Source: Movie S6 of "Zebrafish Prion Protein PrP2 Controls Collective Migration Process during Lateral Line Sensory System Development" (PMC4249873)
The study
The authors reduce PrP2 with morpholinos, or use PrP2 mutants, and examine the posterior lateral line, a sensory system on the body surface whose organs, the neuromasts, come from a group of cells called the primordium.

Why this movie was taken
It is the control for time-lapse recordings of PrP2 morphants. It shows one live control claudinB-GFP embryo at about 30 hpf, anaesthetised and embedded in agarose. The paper uses a standard control morpholino, but does not say whether this embryo received it. claudinB-GFP labels the posterior lateral line cells: primordium, neuromasts and interneuromastic cells. Single panel, greyscale fluorescence, Zeiss Axioplan 2 microscope; brighter means more GFP signal. The methods give one picture every 10 min between 25 and 45 hpf; the file has 19 frames, with no printed clock or scale bar. Embryo orientation is not stated.

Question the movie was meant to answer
In a control embryo, how do the position, shape and organisation of the primordium behave over time?

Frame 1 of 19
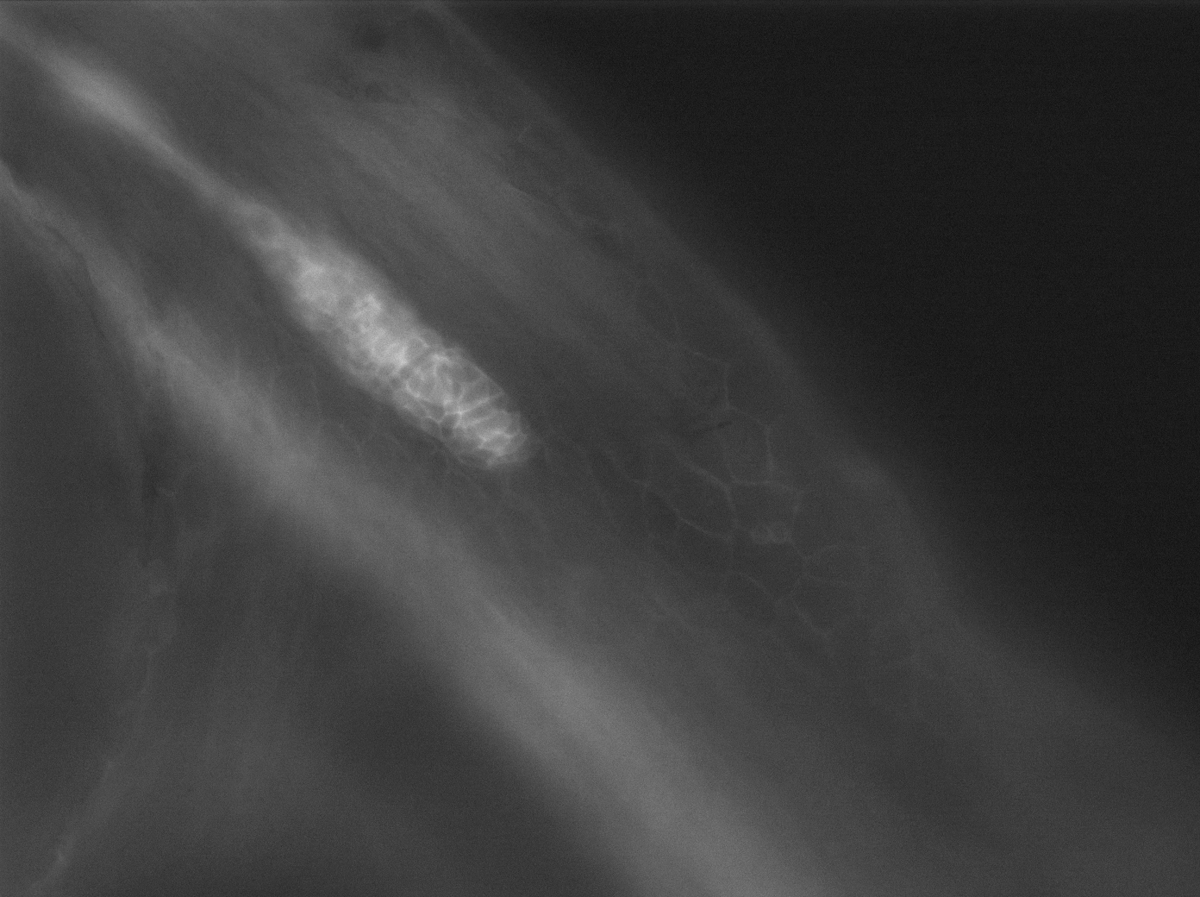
The posterior lateral line primordium is a cohesive group of roughly a hundred epithelial cells that, in zebrafish generally, crawls under the skin from behind the ear to the tail tip. Other work shows that its cells follow a stripe of the chemokine Cxcl12a using Cxcr4b, while trailing cells express Cxcr7b, which removes the ligand and keeps the gradient pointing tailward. Wnt signalling maintains the leading cells, and FGF drives those behind to constrict apically into rosettes, which are deposited as proneuromasts joined by interneuromastic cells. All this requires cells that stay attached yet rearrange, and PrP2 loss is being tested against that balance; this control sets the baseline.

Here the primordium is a compact, elongated collective. ClaudinB-GFP, a membrane-associated junctional reporter, outlines tightly packed cells, and brighter foci in the middle and rear are probably apical centres of forming rosettes. One end is blunt; the other narrows into a labelled strand with a blurred swelling farther along, probably interneuromastic cells and a deposited or separating proneuromast. The blunt end is therefore probably the tailward front, though one frame cannot show movement. The large, faint polygons ahead are probably overlying skin cells, useful landmarks for measuring migration.

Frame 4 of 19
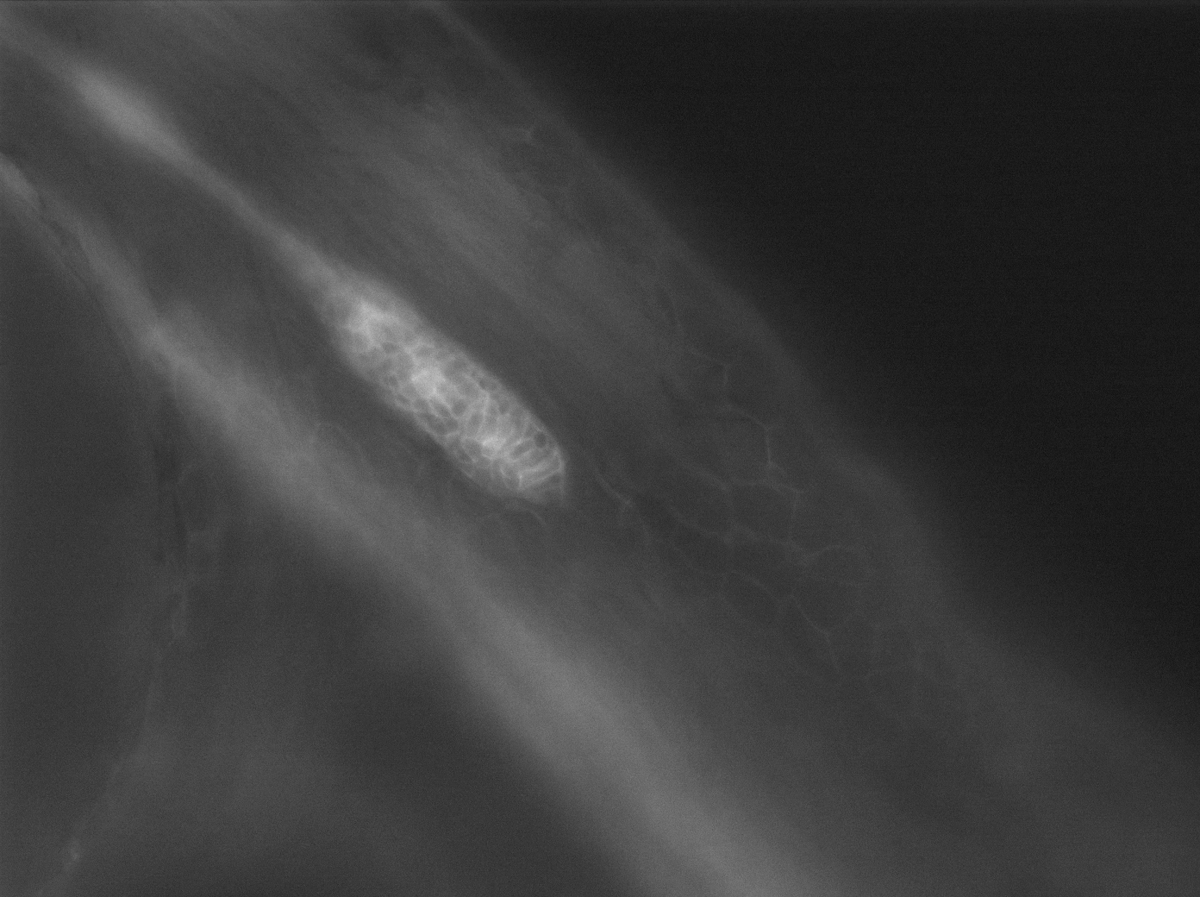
The primordium is migrating as one attached collective, and its blunt end leads, which supports the front-rear assignment made earlier. Over about 30 min at the stated interval, this front advances in small steps by roughly an eighth of the primordium's length, while the skin-cell junctions ahead barely shift, so the whole embryo is not simply drifting. Probably the leading cells pull along the Cxcl12a stripe while adhesion keeps the followers in step.

The followers, though, are moving faster than the leaders. The rear edge advances about twice as far as the front, and the rearmost bright focus gains on those ahead, so the body shortens by about an eighth. Because the foci also close up, a shift in focus is unlikely to explain all of it. In experiments where leading cells were slowed, the primordium was likewise compressed like a concertina (PMC12190344); why the leaders are slower here is not shown. The foci keep their order, as expected if rosettes are carried along as units, and the strand behind lengthens, probably as trailing cells thin out into interneuromastic cells. The swelling behind creeps tailward but lags the primordium, consistent with a proneuromast slowing as it is deposited.

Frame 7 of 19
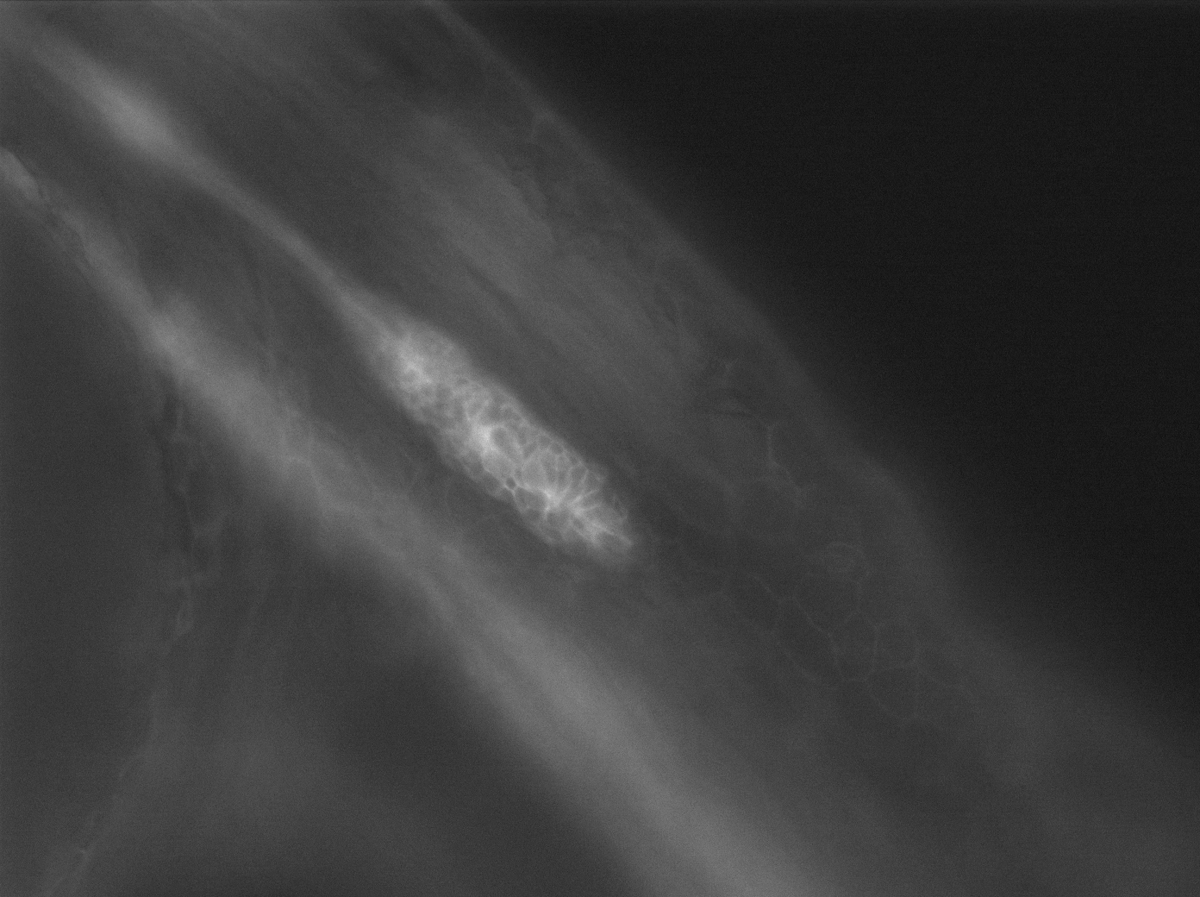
The primordium keeps crawling tailward as one epithelium, and its leaders have sped up. Its front advances by almost a third of the body length in about 30 min, against roughly an eighth before, while the skin junctions ahead stay nearly still. The rear rosette keeps almost the pace it had, so the tip gains nearly twice as much ground as the rear, and the body lengthens again by about a tenth or slightly more. The earlier compression therefore reverses, and the change comes from the front of the collective, not from its rear. The tip becomes narrower and more ragged, so leading cells are probably extending forward, although focus also affects how their edges look.

The three main bright foci keep their order and travel with the group. Around the foremost, elongated cells converge more clearly, as expected if Fgf-driven apical constriction is organising a rosette just behind the leading cells. ClaudinB-GFP alone cannot prove that constriction.

The swelling behind barely creeps, so the labelled strand lengthens and thins. This strengthens the reading of a deposited proneuromast linked by stretching interneuromastic cells.

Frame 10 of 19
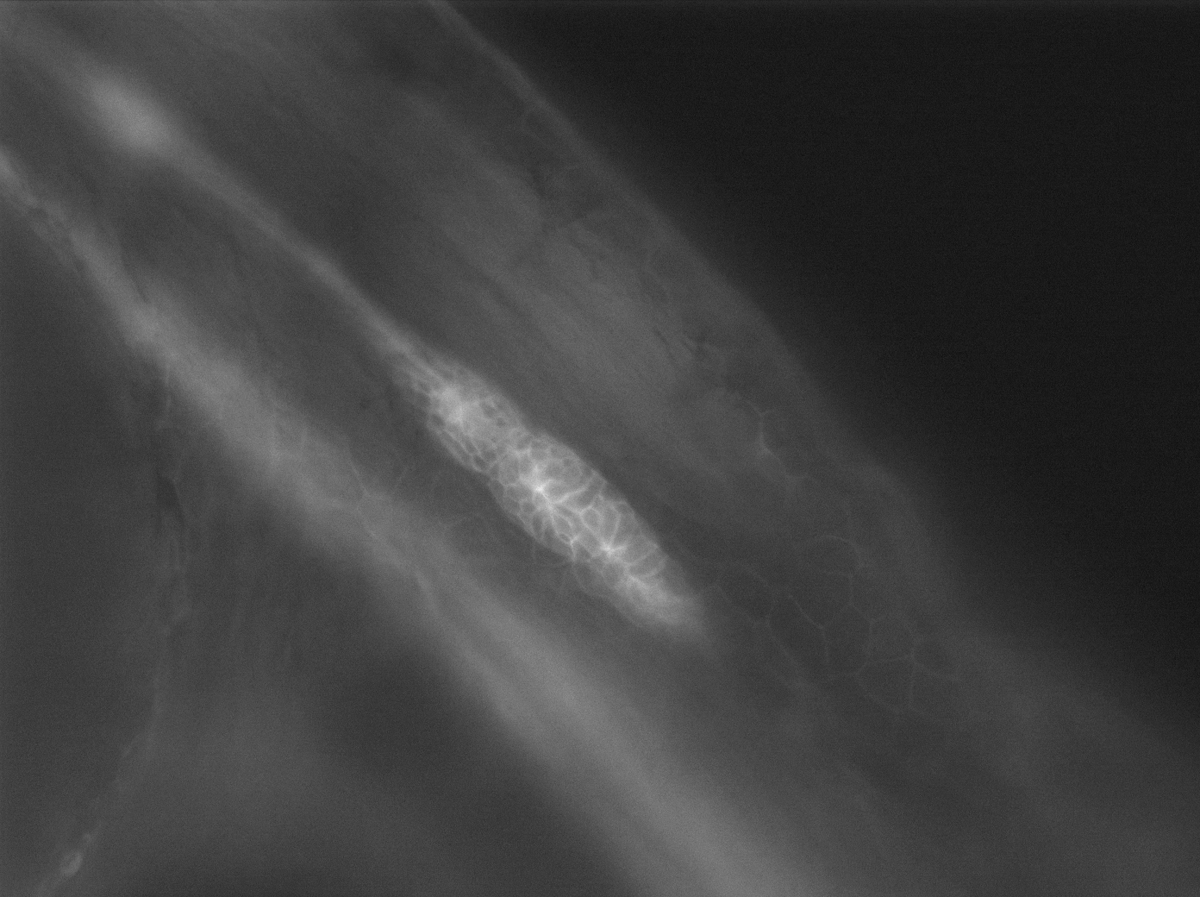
The primordium is still advancing at about its earlier pace, its front gaining a little over a quarter of a body length in about 30 min. The rear rosette keeps the pace it has had so far, but the two ahead of it now move faster: it covers roughly 15 to 25 per cent less ground than they do. The gap behind the middle focus therefore widens progressively, and a shallow waist appears there. This may be the early separation of the next proneuromast. In other work, trailing cells eventually lose their capacity to migrate and are deposited (PMC12190344). Here, however, the rear rosette has not slowed and nothing has detached, so the waist could equally be stretch, as faster leaders draw the epithelium out.

Cells around the middle focus now converge like spokes, as they do at the foremost, so at least two rosettes look well organised, although sharper focus contributes. At the rear, slender cells align with the strand, probably becoming interneuromastic.

The older swelling hardly moves, strengthening the view that it is a deposited proneuromast.

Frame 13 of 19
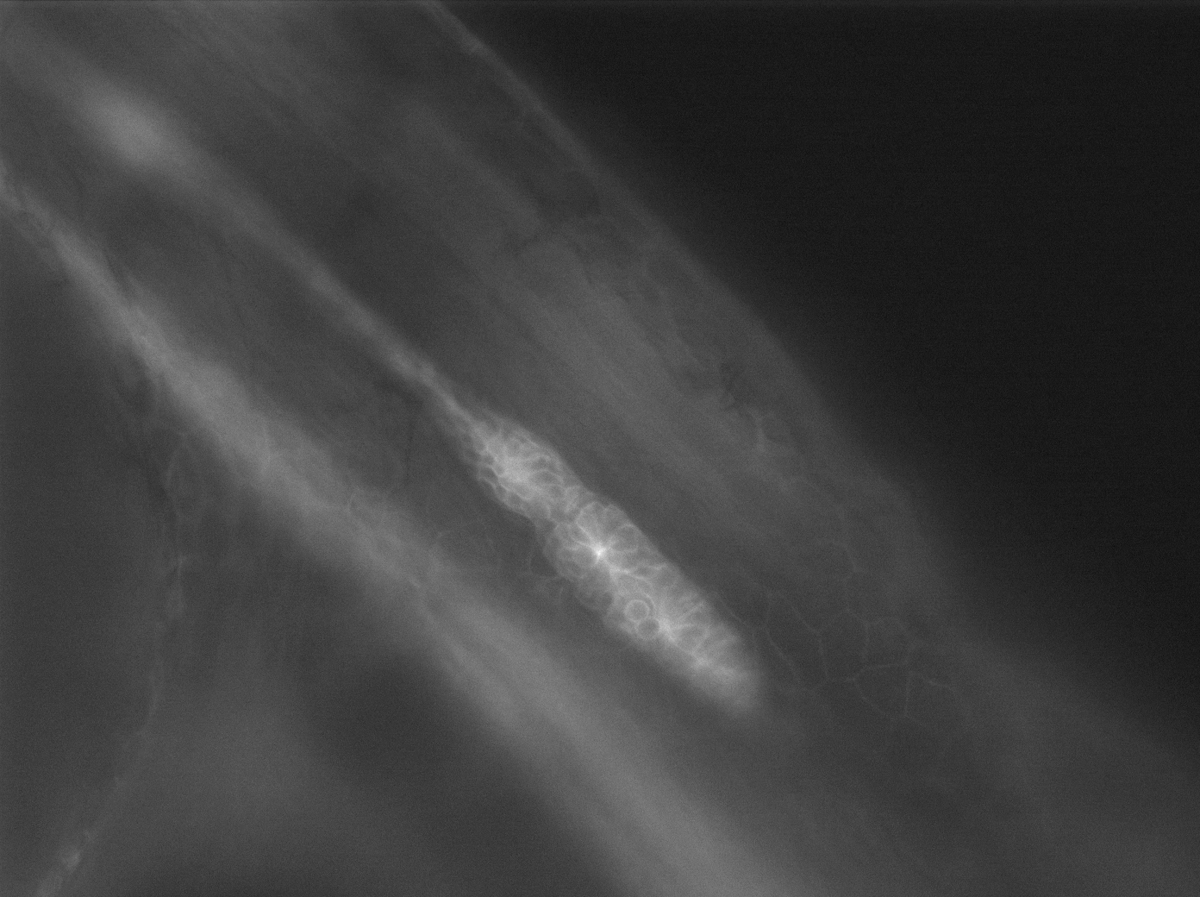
The primordium keeps migrating while its trailing rosette becomes a more distinct unit. The front gains about a quarter of a body length in about 30 min, close to its earlier pace. The rearmost focus travels only about a tenth to a sixth less than the middle one, and slightly farther than it did in the previous interval, so the trailing rosette is not braking. The waist nevertheless deepens, leaving a rear cluster that is still attached and moving. Its cells are probably rounding up around their own centre while faster cells ahead draw away; the movement alone cannot separate early proneuromast deposition from stretch.

The middle rosette's cells now meet at one sharp, star-like centre, probably reflecting continued apical focusing, with some help from focus. A fainter focus ahead of the foremost rosette may be a new one starting, but it is dimmer in this frame.

Beside the foremost rosette, one cell rounds up and is then replaced by two smaller adjoining round profiles, so it has probably divided. ClaudinB-GFP shows no chromosomes to confirm this. In other work too, primordium cells proliferate during migration, which helps replace deposited cells.

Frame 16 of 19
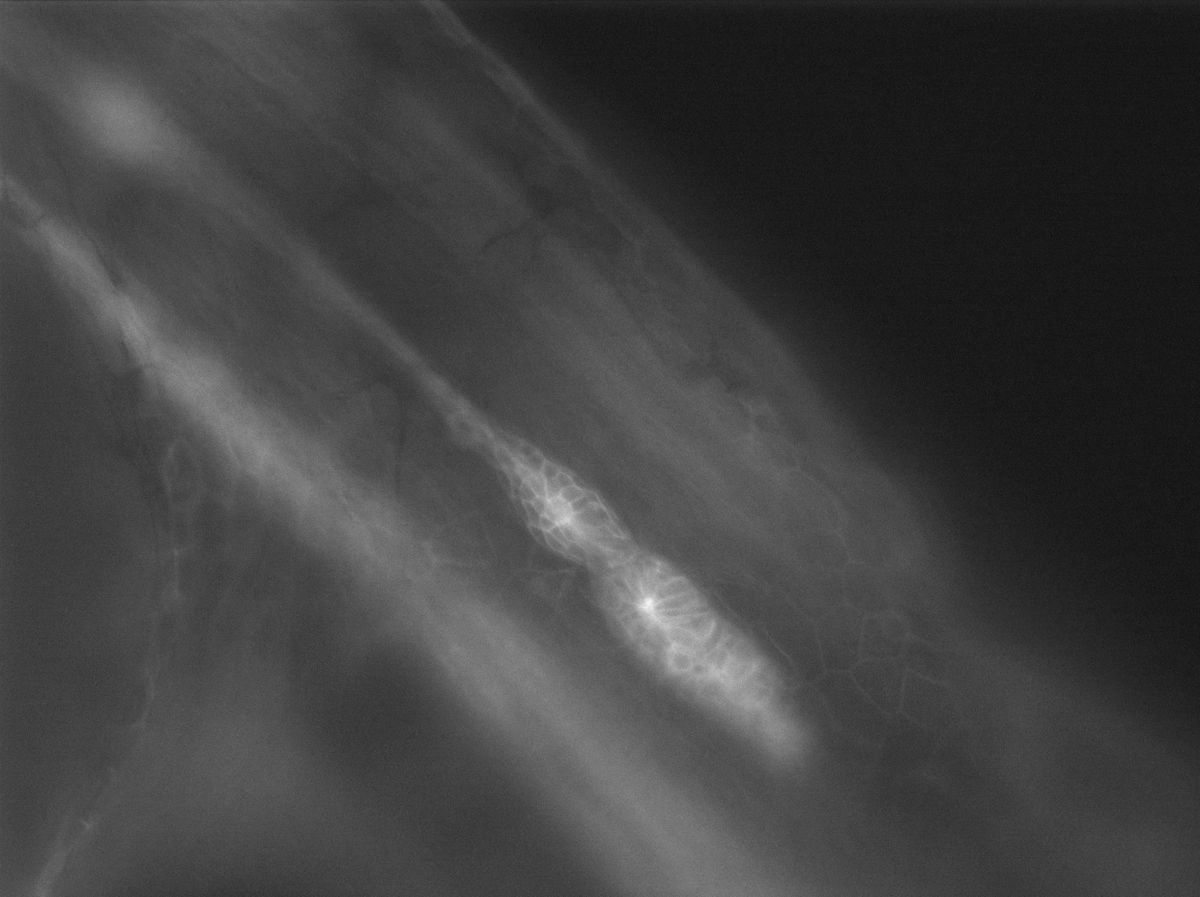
The primordium is becoming two-lobed while the whole collective slows. The front advances by roughly a sixth to a fifth of a body length, clearly less than before; slight headward drift of the embryo explains only a small part of this. All three rosettes cover less ground, the foremost losing most. The rear one still travels somewhat less than the middle one, by between a twentieth and a fifth depending on whether its centre or its cells are followed, and the waist narrows by about a fifth. The lobes stay joined and moving, so deposition is not complete, and the general slowing gives no special sign of a rear that is stopping. Behind the rear cluster, cells taper into the strand and a small bulge sits there, probably one or two cells becoming interneuromastic.

Within the rear rosette, a round, cell-sized profile fills the centre partway through and is shrinking by the end. It may be a cell rounding to divide; in other work the hair-cell progenitor at the centre of the most mature rosette divides before deposition (PMC12190344). No daughters are resolved here.

The middle rosette keeps its sharp centre, with elongated cells fanning forward. The foremost centre becomes harder to resolve, probably through focus or rearrangement. The paired round profiles are lost at once in the packed epithelium, and a fainter unequal pair appears on the same flank by the end, perhaps the same daughters or others.

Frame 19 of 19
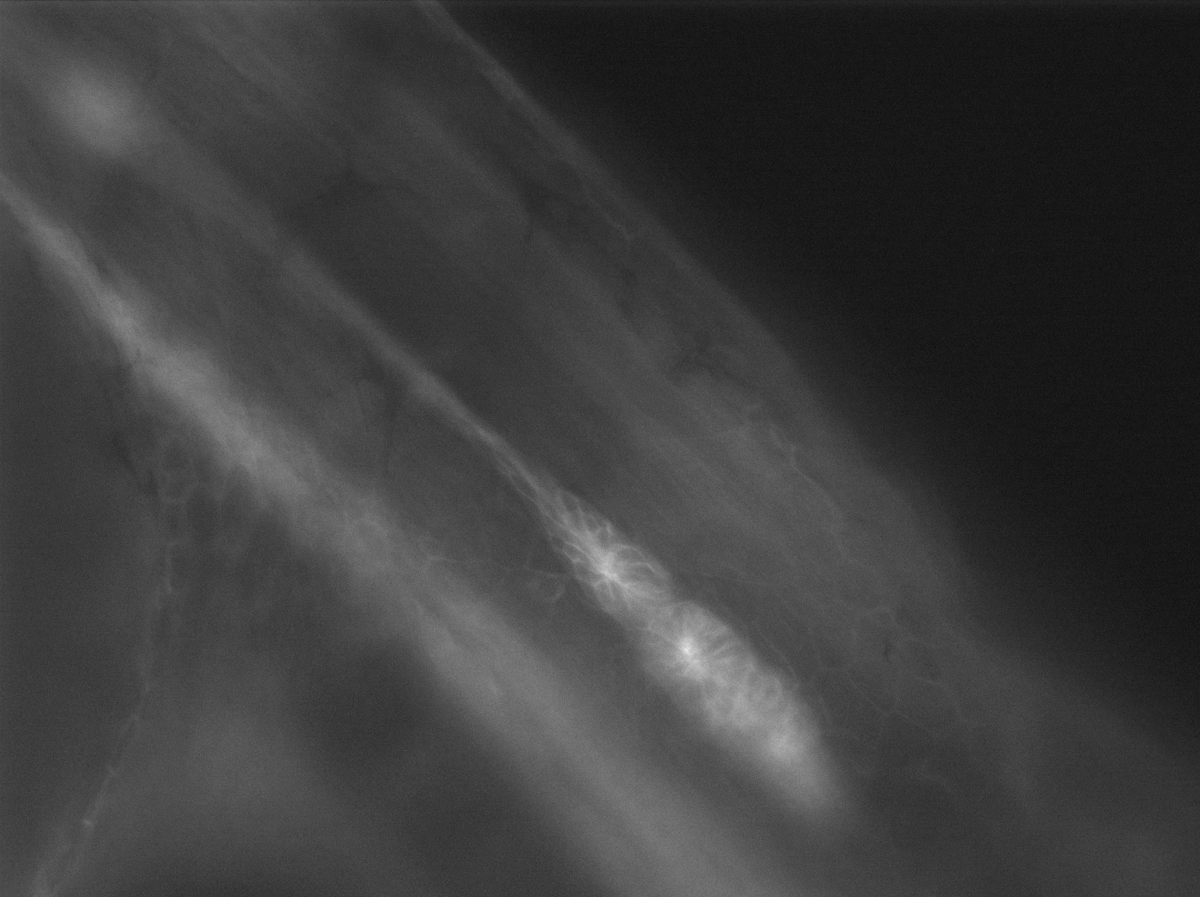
The primordium is still migrating as one body, and the gap between its trailing and middle rosettes is closing because the leading part has slowed. Allowing for slight headward drift, the front gains roughly a sixth of a body length, a little less than before, and the middle rosette covers about a fifth less ground. The rear rosette moves at much the pace it has kept all along and so travels farther than the middle one, and their gap shrinks by about a twentieth to a tenth. This resembles the opening half hour, when slower leaders also let the rear close up. It needs no recoil or pull on the rear, although neither is excluded.

The rear rosette is now more star-like, its round central profile gone. The waist has not relaxed: it remains only a little over half as wide as the leading lobe. The rear cluster is therefore probably a well-organised future proneuromast with its own boundary, but its deposition is not seen by the end. Behind it, the small bulge is left in the lengthening strand, consistent with interneuromastic deposition. A brighter patch near the front may be a rosette centre, but it is blurred.

The control baseline is therefore cohesive advance without pause or reversal, with ordered rosettes whose spacing follows mainly the changing pace of the leaders.

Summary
The posterior lateral line primordium works as a travelling epithelium: its cells stay attached while they migrate and organise into rosettes, the future neuromasts. Other work attributes guidance to Cxcl12a with Cxcr4b and Cxcr7b, and patterning to Wnt and Fgf; none of these is visualised here.

At the stated 10 min interval, the movie spans about 3 h. The front advances about 1.3 starting body lengths: slowest in the first 30 min, faster and nearly even from 30 to 120 min, then slower again. The rear rosette keeps a much steadier pace throughout. The body therefore shortens at first, then lengthens by roughly a quarter to a third by 150 min. Bright claudinB-GFP foci, probably apical rosette centres, travel in order. Star-like organisation is clear at the middle and foremost foci by 90 min, sharpest at the middle one by 120–150 min, and clear at the rear one by 180 min. A waist forms ahead of the rear rosette from about 90 min and persists, with the rear still attached. An earlier swelling, probably a deposited proneuromast, stays behind while the interneuromastic strand lengthens at least threefold.

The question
The movie answers the question partly. Position is clear: the primordium moves tailward along one path without pause or reversal, past nearly stationary skin cells (frames 1, 7, 10, 16 and 19). Shape is fairly clear: it remains one elongated, cohesive group, but shortens, lengthens and gains a waist between the rear rosette and the larger leading part (frames 1, 4 and 10–19). Organisation is well shown in the middle and rear, where cells converge on star-like centres (frames 10, 16 and 19), but focus blurs the leading region late on. A complete deposition is not seen. One embryo, without a scale bar or confirmed morpholino status, cannot define normal variation or show any effect of PrP2.

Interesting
First, the spacing of rosettes follows the leaders more than the rear. The rear rosette moves at a nearly constant pace, while those ahead start slowly, speed up, then slow after about 120 min, so the gap closes, opens and begins to close again. In other work, slowing either leaders or trailing cells changes tension along the primordium and can merge or split rosettes (PMC12190344). I am fairly sure of the motion, less of the mechanics. Cutting the waist with a laser and measuring recoil, with single-cell tracking, would test whether it carries tension.

Second, the strand lengthens at least threefold without a visible break, and a small bulge joins it around 150–180 min. Its cells may stretch, and the primordium may add cells. I am confident of the lengthening, not its source; mosaic nuclear labelling would separate these possibilities.

Third, one round cell beside the foremost rosette is replaced by two by 120 min, and a round, cell-sized profile fills the rear rosette's centre around 130–150 min before that centre turns star-like. The first is probably a division; the second may be the central hair-cell progenitor rounding to divide, but no daughters are resolved. Confocal imaging with a histone marker, an apical ZO-1 reporter and an atoh1a reporter would test both.

